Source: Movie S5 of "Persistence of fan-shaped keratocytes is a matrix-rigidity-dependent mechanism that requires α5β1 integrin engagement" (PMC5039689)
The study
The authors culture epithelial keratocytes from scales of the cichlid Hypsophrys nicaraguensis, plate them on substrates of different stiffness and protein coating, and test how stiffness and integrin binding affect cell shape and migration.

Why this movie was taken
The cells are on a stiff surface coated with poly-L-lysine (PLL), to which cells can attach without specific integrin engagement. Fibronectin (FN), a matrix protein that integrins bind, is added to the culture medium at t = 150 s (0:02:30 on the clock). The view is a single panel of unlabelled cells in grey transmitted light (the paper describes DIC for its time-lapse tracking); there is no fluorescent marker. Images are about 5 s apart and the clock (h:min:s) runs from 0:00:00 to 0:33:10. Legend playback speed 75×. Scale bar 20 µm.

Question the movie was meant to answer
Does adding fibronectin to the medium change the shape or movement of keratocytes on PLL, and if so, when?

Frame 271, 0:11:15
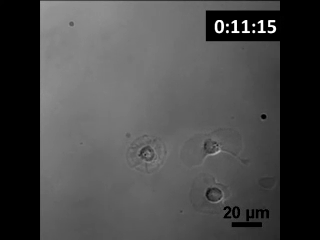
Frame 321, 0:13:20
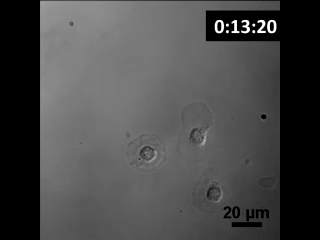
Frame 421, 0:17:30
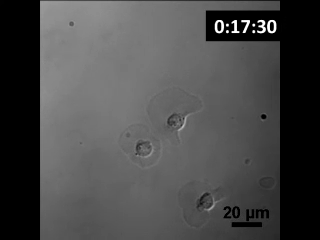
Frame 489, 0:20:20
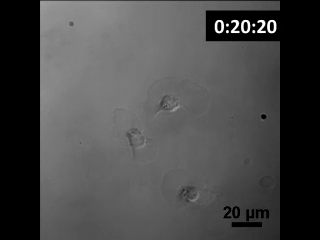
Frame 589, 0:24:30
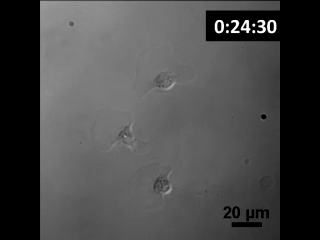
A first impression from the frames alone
The slowest responder breaks symmetry within about two minutes of being touched. Seen: the left cell remains round, folded and centred for about 12 minutes after fibronectin. The leading cell's front meets its rim near 0:14:35 and moulds around it. The left body starts to shift from about 0:16:10, and its lamella smooths by 0:16:50-0:17:30 while extending away from the contact. The leading cell also settled on one fan after its other lobe pressed on the lower cell (about 0:07:05-0:08:30). Inference: contact may supply the asymmetry that fibronectin alone did not, mechanically, by local Rac/Rho signalling, or by carrying adsorbed ligand. Coincidence is very possible with two events, and the lower cell was touched early yet moved late.

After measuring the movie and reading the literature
A bumped round cell soon starts to crawl
One round fish skin cell that had stayed put since fibronectin was added began to crawl about two minutes after a moving neighbour touched it, but the other touched cell waited about eight minutes and a third started untouched, so the bump may be coincidence.

What the claim needs, and lacks, comes first. It needs waiting times in touched and untouched cells, and a controlled touch. Neither can be done with three cells. The comparison the movie does allow is mixed to unfavourable: 1 of 2 touched resting cells started within about two minutes, and 2 of 3 cells began moving without contact.

Keratocytes on poly-L-lysine sit as round, ruffling discs; fibronectin lets them polarise after differing delays. The left cell's event is real. Its body stays within about a micrometre of its starting position to frame 385. The leader meets it at frames 345-349, 14:20-14:30, and the touched rim draws in by 1.1-1.2 µm, about two pixels, part of which could be the tracker following the shared border. The free north-west rim advances, clearly by frames 393-401 and perhaps from 385. The body moves at frames 399-403, about 130 s after touch. A compression jump at frame 401 blurs fine timing, but movement continues far beyond it.

Several measurements go against the causal reading. The left cell had earlier made and lost a smooth lobe, untouched. The leader was polarising and shifting before it reached the lower cell. The lower cell waited about eight minutes after first touch and began moving at 15:00-15:40 free of contact, though its lamella smoothed earlier, as the leader withdrew. The left cell leaves obliquely, over 100° from the contact. All cells have a leftward component. The left and lower starts fall on the rising fibronectin curve (Fig. S3c) and within the paper's 510-1120 s.

The paper reports that spread and outlines these very cells in Fig. 4G, but its panels jump from 10:34 to 26:01, past the collision. Methods say migrating cells in contact with neighbours were neglected. Other movies cannot decide: 0 of 2 opened were usable.

The idea is known. The nearest paper opened, PMC4361886, models collisions that start stationary keratocyte-like cells and cites the fragment experiments. What is left is one intact cell, in one movie, that started after a touch. Seen: touch, flattening, advance, movement. Untested: cause and mechanism. I favour fibronectin timing with incidental contact (about 55%) over a contact effect (about 35%). The next test is to compare waiting times and front direction in touched and isolated cells, or dent the rim with a pipette.

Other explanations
1. Fibronectin clock, contact incidental (about 55%). For: Fig. S3c, read by eye, shows TRITC-FN on PLL near 1,400 at 500 s, 4,200 at 750 s, 7,100 at 1000 s, 9,100 at 1250 s; left body onset is about 995-1005 s and lower about 900-940 s; the paper gives starts at 510-1120 s; 2 of 3 cells start without contact. Against: leaves the closeness of touch and start in the left cell to chance.
2. Mechanical trigger of a bistable cell (about 24%). For: flattened border, later free-side advance, precedent in fragments and models. Against: oblique direction, delay of about 95-125 s, 1 of 2 touched cells only, dent of about 2 px.
3. Contact-inhibition type signalling, Rac/Rho (about 9%). For: protrusion on free margins. Against: no reporter or perturbation; lower cell waited about 8 min.
4. Ligand carried by the neighbour (about 2%). For: nothing beyond possibility. Against: fibronectin is in the medium.
5. Shared directional cue, such as a gradient (about 8%). For: first movements all have a leftward part (leader 169°, left 141-146°, lower -130° then 175°), and R polarised first, on the right. Against: three cells, addition site unknown, lower cell's first movement is down-left; diffusion over about 70 µm should take about a minute (inference).
6. Artefact (about 2%). Drift excluded. The frame-401 compression jump falls at onset, but the rim change and 3 SD shift begin by 399 and movement continues to many pixels.

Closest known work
NEAREST OPENED: PMC4361886 (passages), Löber et al. 2015, model calibrated to keratocytes: stationary round cells can be set in motion by cell-cell interactions; it cites Verkhovsky et al. 1999, where motile fragments either set stationary ones moving or are stopped. Same: moving object activates a stationary one. Differs: model and fragments. What is left as new: at most one intact keratocyte on PLL plus fibronectin starting after a touch, cause untested. Verkhovsky 1999 was not read.
PMC5206284 (opened, passages): model in which a one-sided push or internal fluctuation breaks symmetry. Same idea, no cell pair.
PMC2913244 (opened, passages): neural crest contact lowers Rac at the junction and raises it at the free edge. Same geometry, other cells; in the passages read no stationary cell started by a collision.
PMC6396918 (opened, passages): moving keratocyte pairs turn before touching. Both already move.
PMC3086868 (abstract opening in search only, not opened): adhesion strength sets keratocyte shape.
My searches showed no paper on contact-triggered start of fibronectin-rescued keratocytes; the search covers titles and abstracts of open papers only.

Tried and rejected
Drift (0.2 px or less), repeated frames (only black ones), focus change (spot contrast steady). First tracker lost the lower cell to the scale-bar text and was replaced. Overall fold index did not mark onset cleanly: it falls only modestly and has encoding jumps. Rim tracking in W stalls near 15.3 µm after about frame 401 as the edge thins; the automatic per-sector onset stopped with an error after E (departure at frame 351), so the W, NW and N onset rests on windowed means and the kymograph. 'Leader settled because of contact' rejected: it was polarising and shifting first. 'Release of contact triggers smoothing' cannot be tested: two overlapping events, one beginning at a compression jump. S7 as replicate rejected for resolution.

